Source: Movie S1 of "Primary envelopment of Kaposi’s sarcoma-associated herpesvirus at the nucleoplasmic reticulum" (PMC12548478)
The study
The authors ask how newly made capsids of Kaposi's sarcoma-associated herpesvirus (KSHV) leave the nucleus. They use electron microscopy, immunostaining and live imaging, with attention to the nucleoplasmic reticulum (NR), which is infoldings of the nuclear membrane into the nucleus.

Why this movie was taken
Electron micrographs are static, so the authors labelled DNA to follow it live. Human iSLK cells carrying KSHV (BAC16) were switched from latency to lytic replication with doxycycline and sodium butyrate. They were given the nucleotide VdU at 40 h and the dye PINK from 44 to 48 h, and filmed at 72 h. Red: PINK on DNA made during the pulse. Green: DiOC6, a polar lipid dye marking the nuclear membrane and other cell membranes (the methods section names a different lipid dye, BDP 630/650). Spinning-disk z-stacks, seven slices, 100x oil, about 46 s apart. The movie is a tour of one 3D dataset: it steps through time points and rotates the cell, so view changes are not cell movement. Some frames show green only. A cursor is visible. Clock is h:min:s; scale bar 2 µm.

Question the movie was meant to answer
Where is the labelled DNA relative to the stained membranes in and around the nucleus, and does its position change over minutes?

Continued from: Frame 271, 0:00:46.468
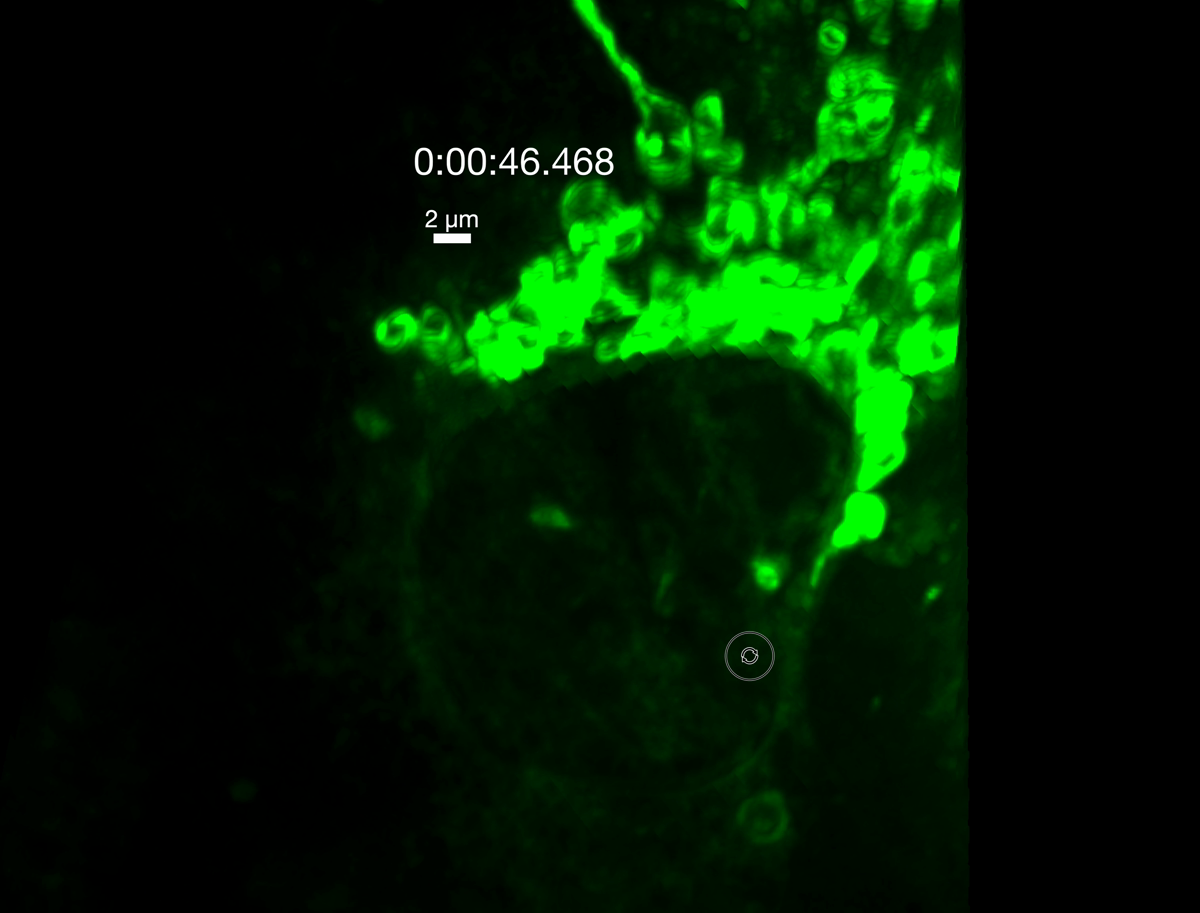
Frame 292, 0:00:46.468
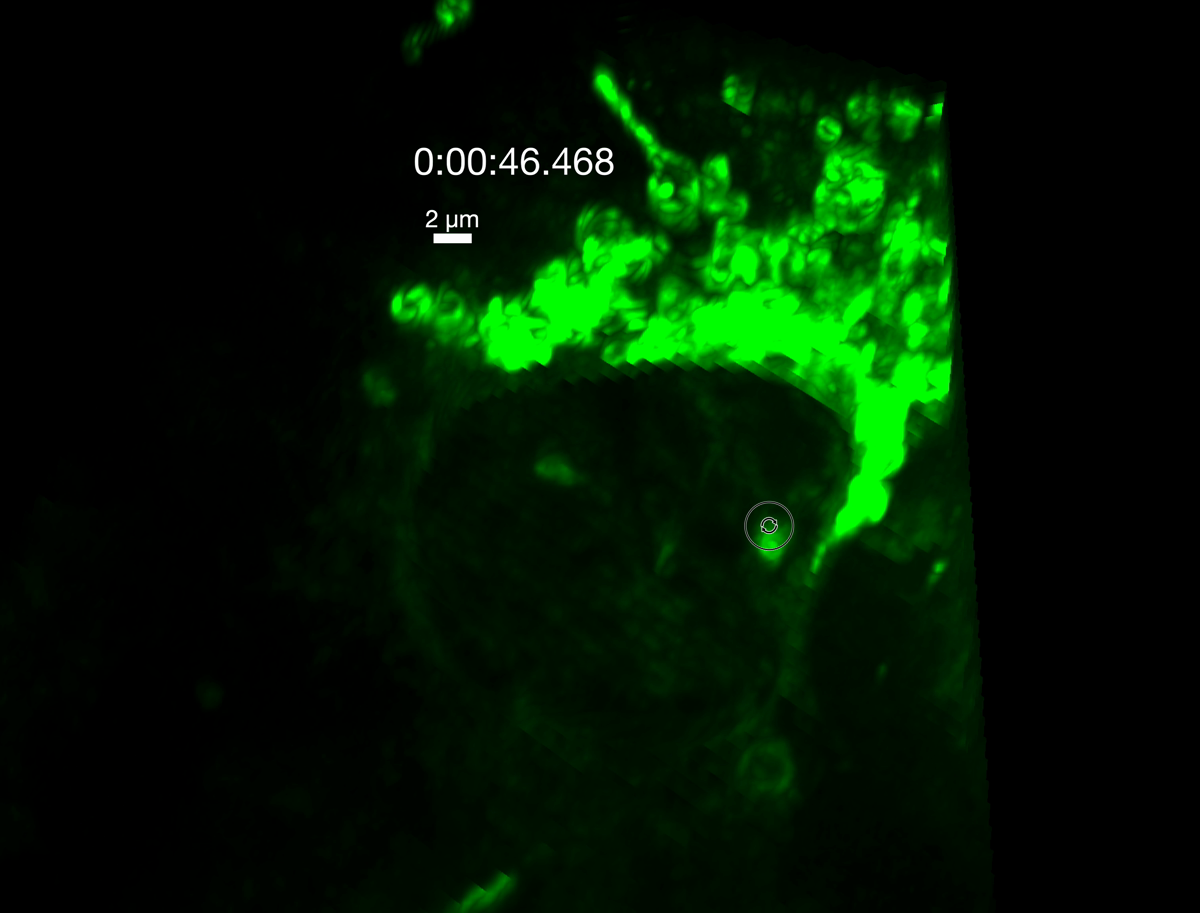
The cell is still held at 0:00:46.468, so neither envelope nor organelles have moved. The volume is tipped further from face-on, and the nucleus foreshortens while the perinuclear organelles pile into an almost continuous band. The rounded body beside the nucleus now blends with the membrane above it and the strand below, again by overlap.

The spot nearer the envelope and the faint loop shift much as the neighbouring membranes do, but the deeper spot moves a further 0.5 µm or so toward the clump. The loop's distance from the line joining the spots grows to about 2.2 µm although the nucleus shortens, so the deeper spot probably lies at a different depth from the other two. None is carried clearly out of the nuclear outline, which cannot exclude organelles just over or under the nucleus. The spot nearer the envelope, partly hidden by the cursor, stays separate from the strand, with no stalk visible.

The nuclear shoulder has a stair-stepped border, a rendering effect. PINK is still not shown, leaving the DNA unplaced.

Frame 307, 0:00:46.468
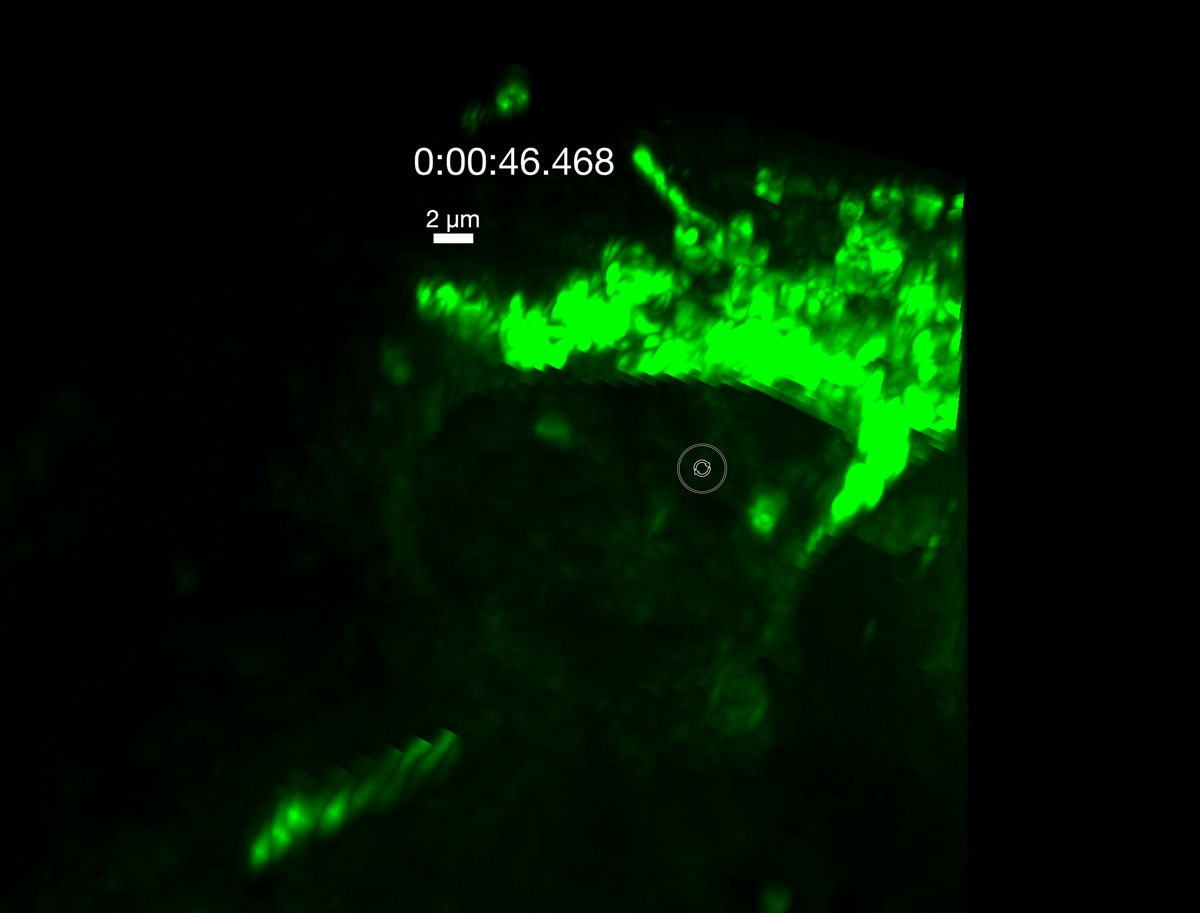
The cell is still held at 0:00:46.468, so no membrane has moved. The stack is tipped further from face-on: the nucleus foreshortens, and its rim away from the organelles fades because of the viewing angle, not envelope loss.

With the cursor off it, the intranuclear spot nearer the envelope is a compact body about 1 µm across. It remains separate from the tapering strand, with no stalk to the envelope, so it could be a cross-cut infolding or a small organelle over or under the nucleus. The deeper spot closes on the organelle clump more than foreshortening explains, while the gap between the two spots does not shrink and the loop keeps its 2.2 µm offset from the line joining them. The deeper spot therefore lies at a different depth from the other spot and the loop. NR could occupy several levels, but so could unrelated organelles.

The elongated body now fully visible beyond the nuclear pole is probably a mitochondrion, perhaps a neighbour's, its stripes being optical slices. PINK is still not shown, leaving the DNA unplaced.

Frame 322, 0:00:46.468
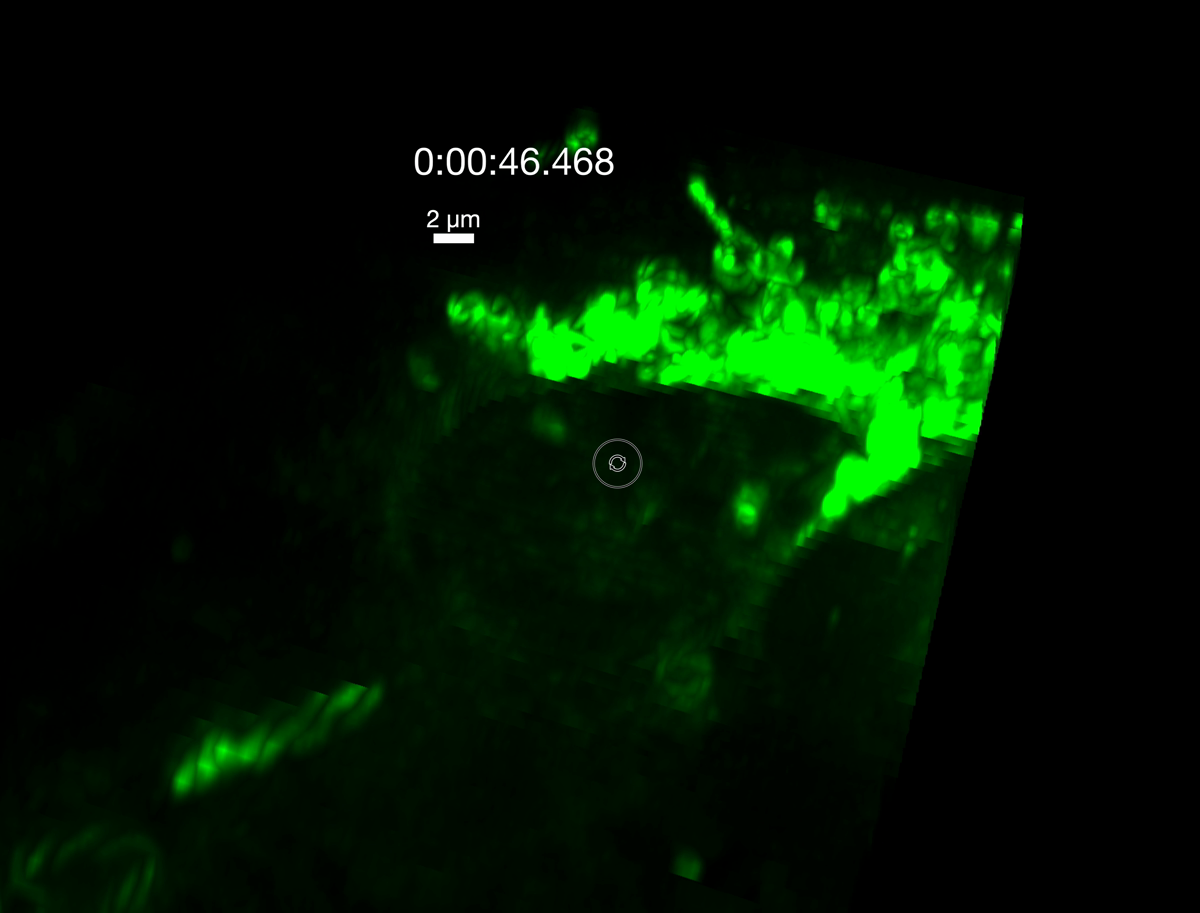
The cell is still held at 0:00:46.468, so its membranes have not moved. The volume is swung and tipped a little further, then settles, and the nucleus and its surrounding organelles skew together as one fixed set.

Both intranuclear membrane spots stay within the nuclear outline. The deeper one edges toward the rings at the clump's end, but it approaches a dim cytoplasmic body outside the rim just as much, and the loop keeps its distance from the line joining the spots. Foreshortening explains this step, so it adds nothing to the case for different depths, nor weakens it. The spot nearer the envelope looks narrower but is still separate from the tapering strand, so no stalk ties it to the envelope. Infoldings and small organelles over or under the nucleus both remain possible.

Well outside the nucleus, beyond the elongated body, a large, dim membrane outline comes into view. Its repeated contours are probably optical slices of one rounded compartment, perhaps a vacuole or a neighbouring cell's membrane, not stacked membranes. PINK is still not shown, leaving the DNA unplaced.

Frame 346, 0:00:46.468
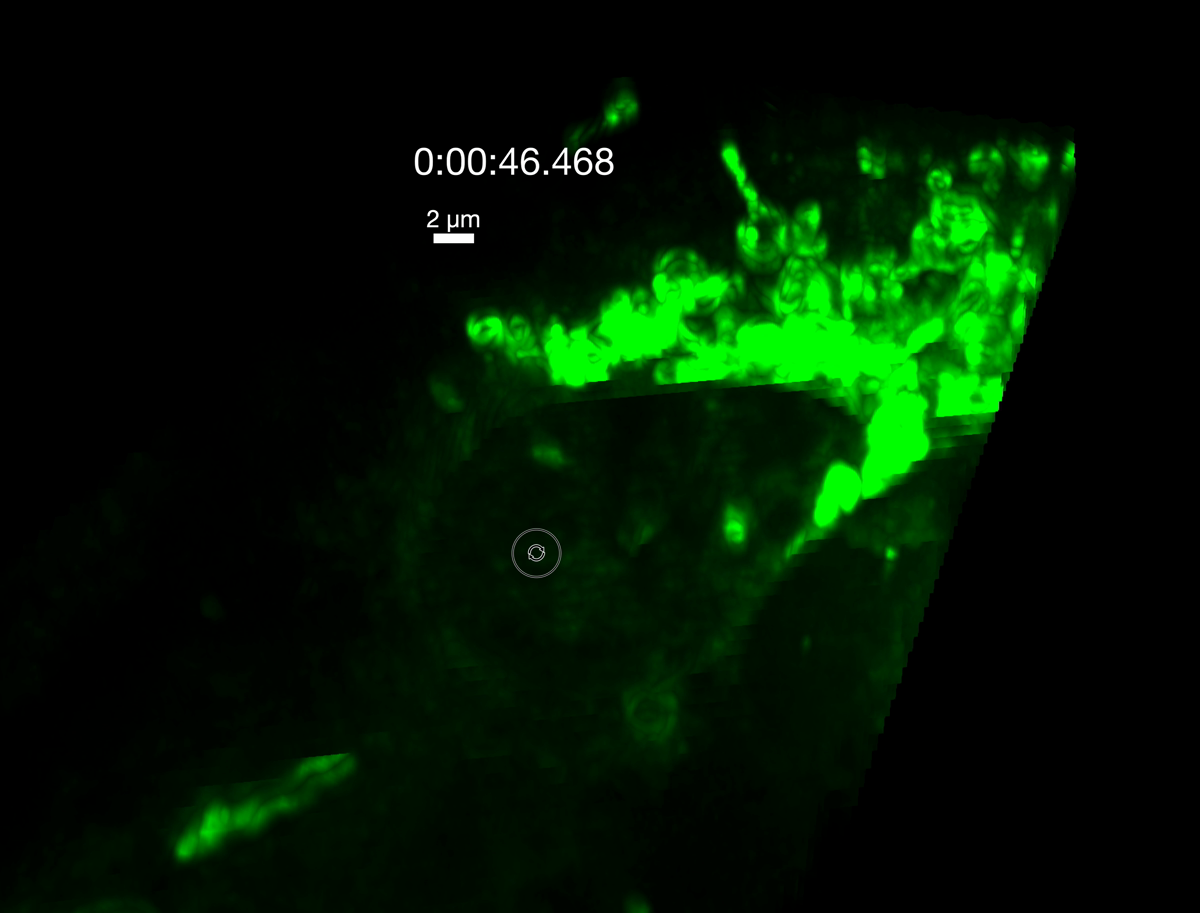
The cell is still held at 0:00:46.468, so no membrane has moved. The volume tips partway back toward face-on, and the nucleus opens out with its crowded organelles. The rounded body beside the nucleus separates from the elongated one again, confirming that their joining was overlap, and rings with dark lumens reappear in the cytoplasm.

The intranuclear spot near the clump moves away from it by more than the nucleus opens, reversing its earlier approach, while the gap between the two spots narrows slightly. This supports different depths for these membranes. The faint loop is clearer, but neither it nor either spot shows a stalk to the envelope, so NR and organelles over or under the nucleus both remain possible.

The stripes in the elongated body vanish abruptly as the stepped nuclear border becomes straight, so both are rendering effects; a single mitochondrion remains plausible. PINK is still not shown, leaving the DNA unplaced.

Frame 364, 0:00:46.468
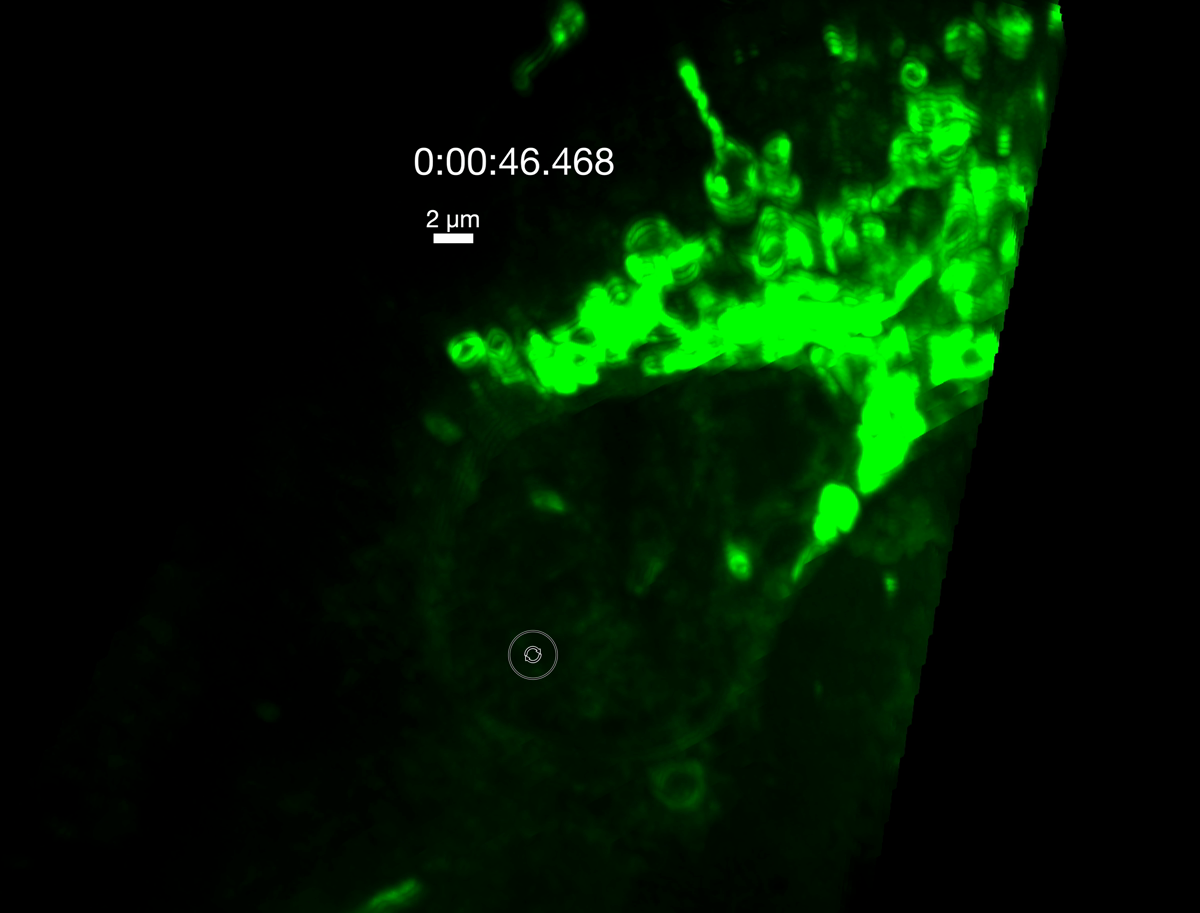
The cell is still held at 0:00:46.468, so neither its envelope nor its organelles have moved. The volume continues toward face-on, and the faint nuclear rim can again be followed around much of the nucleus. The straight border between the nucleus and the organelle clump gives way to a curved edge, with short tubules reappearing at the nuclear shoulder, so that border was not a membrane.

In the cytoplasm, rings with dark lumens open out, one joined in this view to a beaded tubule. Partly swollen mitochondria are a plausible reading, though overlap or another organelle could look similar.

Both intranuclear spots and the faint loop persist, and the gap between the spots barely changes. The spot nearer the envelope draws away from the clump about as much as the nucleus opens, so this turn adds little to the case for different depths. It remains separate from the tapering strand, with no stalk, leaving NR unproven. PINK is still not shown, so the DNA is unplaced.

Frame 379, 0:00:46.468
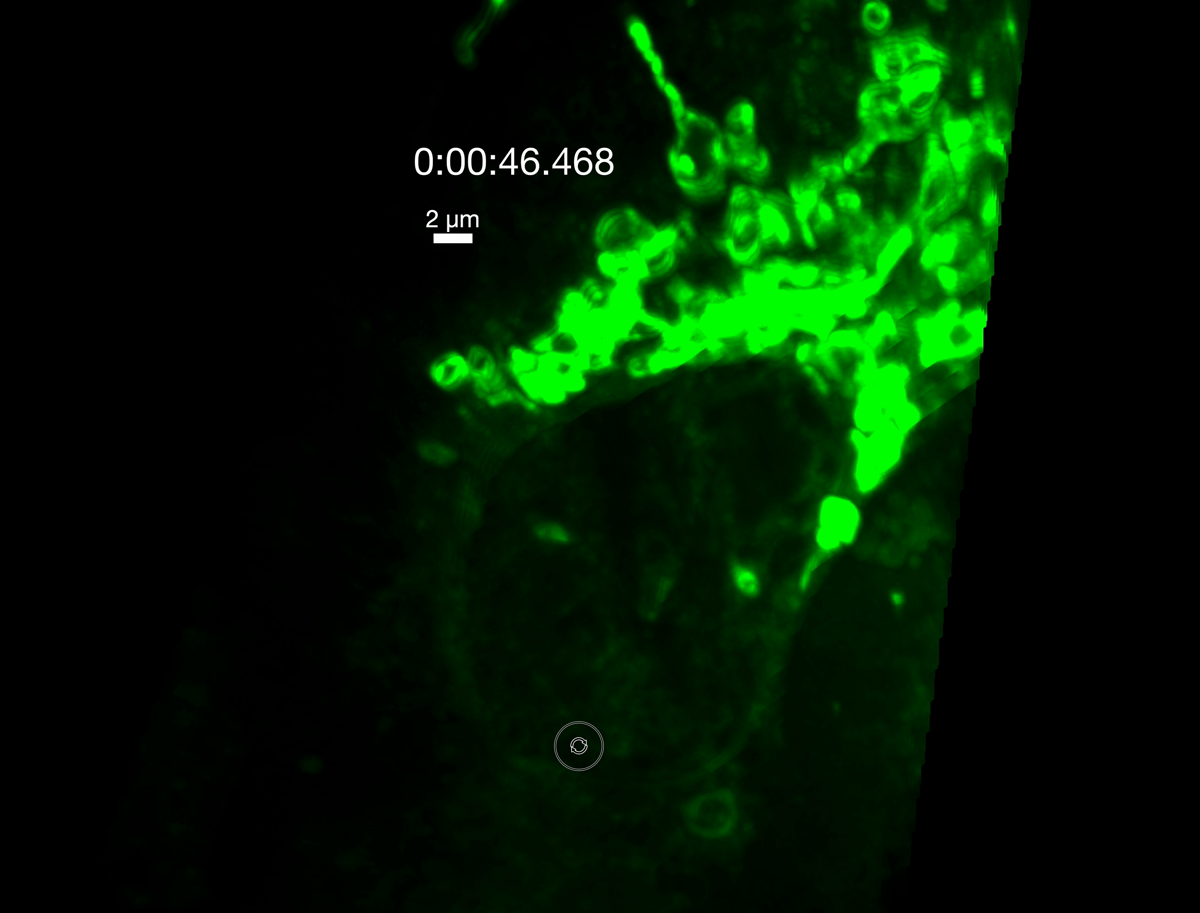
The cell is still held at 0:00:46.468, so no organelle has moved. The volume swings and keeps opening toward face-on. Beside the nucleus, the rounded body separates more clearly from the elongated one, and a thin dark cleft appears partway along the elongated one. That "single" body may be two or more closely packed organelles, perhaps mitochondria, although a fold in one organelle could look the same.

The intranuclear spot farther from the tapering strand moves away from the organelle clump by proportionally more than the nucleus opens. Its distance to the other spot barely changes, but the loop closes on the line joining them, from about 1.8 to 1.4 µm, as the view flattens. Both the clump edge and the deeper spot therefore seem to lie at different depths from the spot nearer the envelope. That leaves room for infoldings at several levels or organelles above and below. Neither spot nor the loop shows a stalk to the envelope, so NR remains unproven. PINK is still not shown, leaving the DNA unplaced.

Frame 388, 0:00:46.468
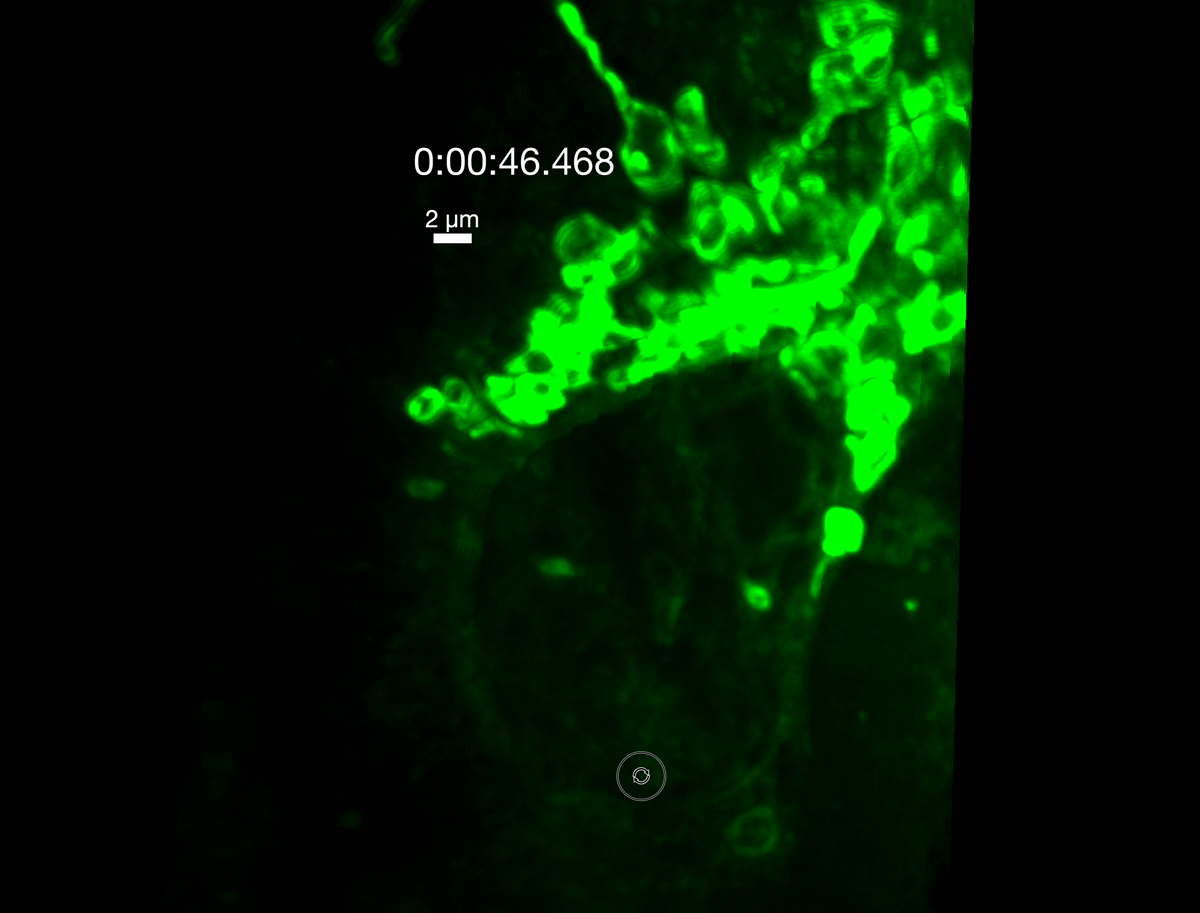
The cell is still held at 0:00:46.468, so no membrane has moved. The volume mostly swings within the plane of view while opening slightly. The two intranuclear spots and the dim ring outside the nuclear pole turn together, and the loop closes a little further on the line joining the spots, to about 1.2 µm, which agrees with these membranes lying at different depths but tests it only weakly.

The spot deeper in the nucleus again draws away from the small rings at the end of the organelle clump. It draws away from a dim cytoplasmic body outside the rim by about as much, so opening of the tilted view may explain this without any depth difference involving the rings.

At the nuclear shoulder, short tubules and a faint length of envelope stand out more separately from the flanking body, so those organelles probably lie against the nucleus rather than within it. The spot nearer the envelope keeps its gap from the strand, with no stalk, so NR stays unproven. PINK is still not shown.

